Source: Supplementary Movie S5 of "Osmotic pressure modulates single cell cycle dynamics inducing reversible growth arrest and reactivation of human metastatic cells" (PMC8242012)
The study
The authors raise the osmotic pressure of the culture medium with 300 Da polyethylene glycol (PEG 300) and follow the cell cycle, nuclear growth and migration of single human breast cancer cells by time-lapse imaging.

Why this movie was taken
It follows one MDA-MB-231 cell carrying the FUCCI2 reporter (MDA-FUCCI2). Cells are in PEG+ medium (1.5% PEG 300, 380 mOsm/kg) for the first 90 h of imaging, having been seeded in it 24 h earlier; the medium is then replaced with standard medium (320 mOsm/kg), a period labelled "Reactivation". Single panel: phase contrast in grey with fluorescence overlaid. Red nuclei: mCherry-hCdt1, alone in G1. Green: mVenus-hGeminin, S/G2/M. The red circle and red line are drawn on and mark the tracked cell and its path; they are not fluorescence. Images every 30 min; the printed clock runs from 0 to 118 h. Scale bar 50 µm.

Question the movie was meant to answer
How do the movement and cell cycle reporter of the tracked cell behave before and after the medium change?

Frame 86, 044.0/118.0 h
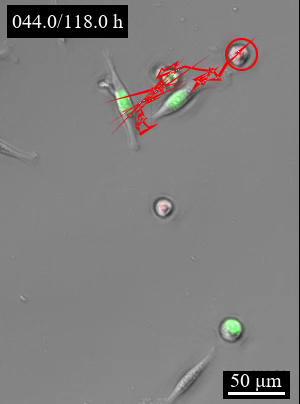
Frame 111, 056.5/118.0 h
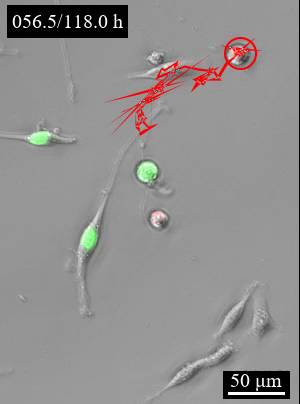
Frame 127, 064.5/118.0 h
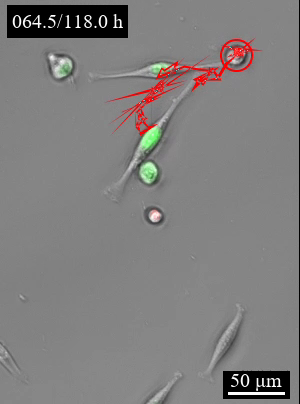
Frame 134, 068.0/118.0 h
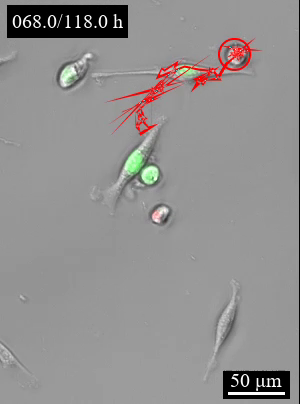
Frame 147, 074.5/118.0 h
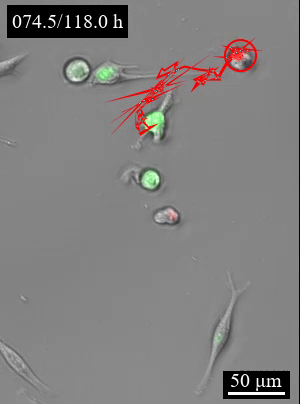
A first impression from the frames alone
Movement recovers about 10 h before the cycle reporter changes, after a long round hold in G1. Frames: the cell stays round and faintly mCherry-hCdt1 positive without net travel from about 41.5 to 76 h. It is pointed at 78.5 h, stretched by 81.5 h and travelling widely by 83-84.5 h, but mVenus-hGeminin appears only at 90-90.5 h. Inference: adhesion and motility are released first, and G1 exit may depend on them or simply be slower. This would be a reversible dormancy-like state with two separable brakes. Fresh medium and partial towing at 83-84 h are confounders.

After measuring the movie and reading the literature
Released cells usually move before cycling resumes
In one filmed field of stressed breast cancer cells returned to normal medium, cells as a group moved faster within about 2 to 5 hours, while 7 of the 9 tracked cells seen to restart their division cycle did so later, though no test shows that one step causes the other.

The cause of the order reported here is untested: no movie exchanges PEG+ for fresh PEG+ medium, and none blocks spreading or G1 exit. What can be checked is timing.

In the tracked cell, a long round hold in G1 ends at the medium change. The best sign of recovery is shape: pointed at 78.5 h and spread or polarised through much of 79-82 h. Its dramatic travel at 83-84.5 h is made as a round cell along a neighbour's body, so it is probably carried, and the step across the change itself may be a stage shift. The drawn circle trails by one frame. Nuclear Geminin is clearly above an unresponsive red cell at 88.5 h, earlier than the 90-90.5 h read by eye. The 10 h lag survives, but for one cell, and the movement half rests on shape.

Movie S4 offers a small population, one field. Red nuclei speed up from 5.5 to 15 um/h within roughly 2-5 h of the change. Net 2-h displacement rises too, with a fall back to 7.8 um on the way. The Geminin-positive fraction rises more slowly, from 0.29 to 0.60 over about 20 h, though it already reaches 0.38 by about 98 h. Of 30 red-start tracks, 9 turned positive: 7 late (5.5-18 h after 93 h) and 2 early (1.5, 3.5 h). The other 21 were not seen to turn, most being lost early. So movement usually leads; it is not a rule, and it was not timed per cell.

Fresh medium remains a rival. PEG+ cells slowed from 13.9 to 5.5 um/h before the change, as ageing medium might cause. Control cells in S1 kept their speed over 90 h in unchanged medium, which weakens that rival without excluding an interaction with PEG.

The most economical reading is ordinary: movement recovers in hours, and a cell parked in G1 must finish it before Geminin builds up. The median lag of 11.5 h resembles the paper's control G1 of about 11 h (Fig. 6D), but that is a resemblance. Against a simple gate, 8 of 10 unconverted tracks moved 80 um or more at 2-6 h without gaining Geminin while followed. Cycling cells elsewhere enter S phase without spreading (PMC3535415).

The paper shows both recoveries and a similar delayed Geminin trace, with an early small step that could shorten the lag (Figs 5, 6A). It does not compare the timing in what was read. This is a modest timing detail of a known reactivation.

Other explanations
1. Fresh medium or serum, not osmolarity: about 20%, not excluded. For: medium over 110 h old; PEG+ red-nuclear speed decays from 13.9 to 5.5 um/h before the change. Against: in S1 control, one field, red nuclei keep their speed over 90 h in unchanged medium (7.9 to 8.4 um per 30 min, range 7.7-10.2) while nuclei rise from 47 to 174. That control does not exclude an age-by-PEG interaction.
2. Towing: about 75% for the tracked cell's 83-84.5 h travel (1 cell). It does not explain the shape at 79-82 h. Its share of the S4 speed rise was not measured.
3. Detection delay, about 15%: Geminin starts at once but is hidden by display. For: the paper's reactivated cell has a small green step within about 4 h of release and a steep rise near 88 h (Fig. 6A), which would shorten the lag. It is apparently another cell, since its red falls away while the movie cell stays red with green to about 111 h. Against: movie green stays at control-cell level to 87 h, 1 cell.
4. Spreading or adhesion gates G1 exit: about 5%, untested. Against a simple version: among unconverted tracks with a 2-6 h path, 8 of 10 covered 80 um or more without gaining Geminin while followed (follow-up short for most, mislinks possible).
5. Stage jump: affects only the 76-78.5 h step.

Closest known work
Nearest opened: PMC8242012 (source). Same release, recovered speed and delayed Geminin trace. Left as new: only the relative timing, from one S4 field and one S5 cell.
PMC3535415 (opened, passages): cycling cells enter S phase without spreading if MAPK activity remains; re-entry from quiescence is described as needing cytoskeletal integrity. Same question of spreading versus G1 exit; no osmotic stress or motility timing.
PMC5997297 (not opened, abstract opening): FUCCI-MDA-MB-231 migration and cell-cycle phase; no arrest and release seen in it.
PMC3875446 (not opened, abstract): S/G2/M colon cancer cells more motile than G1.
PMC9371707 (not opened, abstract): sheet displacement on serum-stimulated exit from quiescence in keratinocytes.

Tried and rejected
Automatic red-blob listing of the tracked cell picked up the drawn path. The same-frame circle gave wrong positions; one-frame shift fixed it. Whole-field phase correlation across the change gave zero shift, not trusted because of static overlay. First script failed on a missing module. Net path after 83 h rejected as a motility measure because of neighbour contact. Pre-41 h displacement of the tracked cell was dropped as evidence that it moved by itself: it too occurred with neighbours in contact. Searches 28, 34, 35 and 38 found no paper ordering movement and cycle re-entry after osmotic release; the search covers titles and abstracts only.

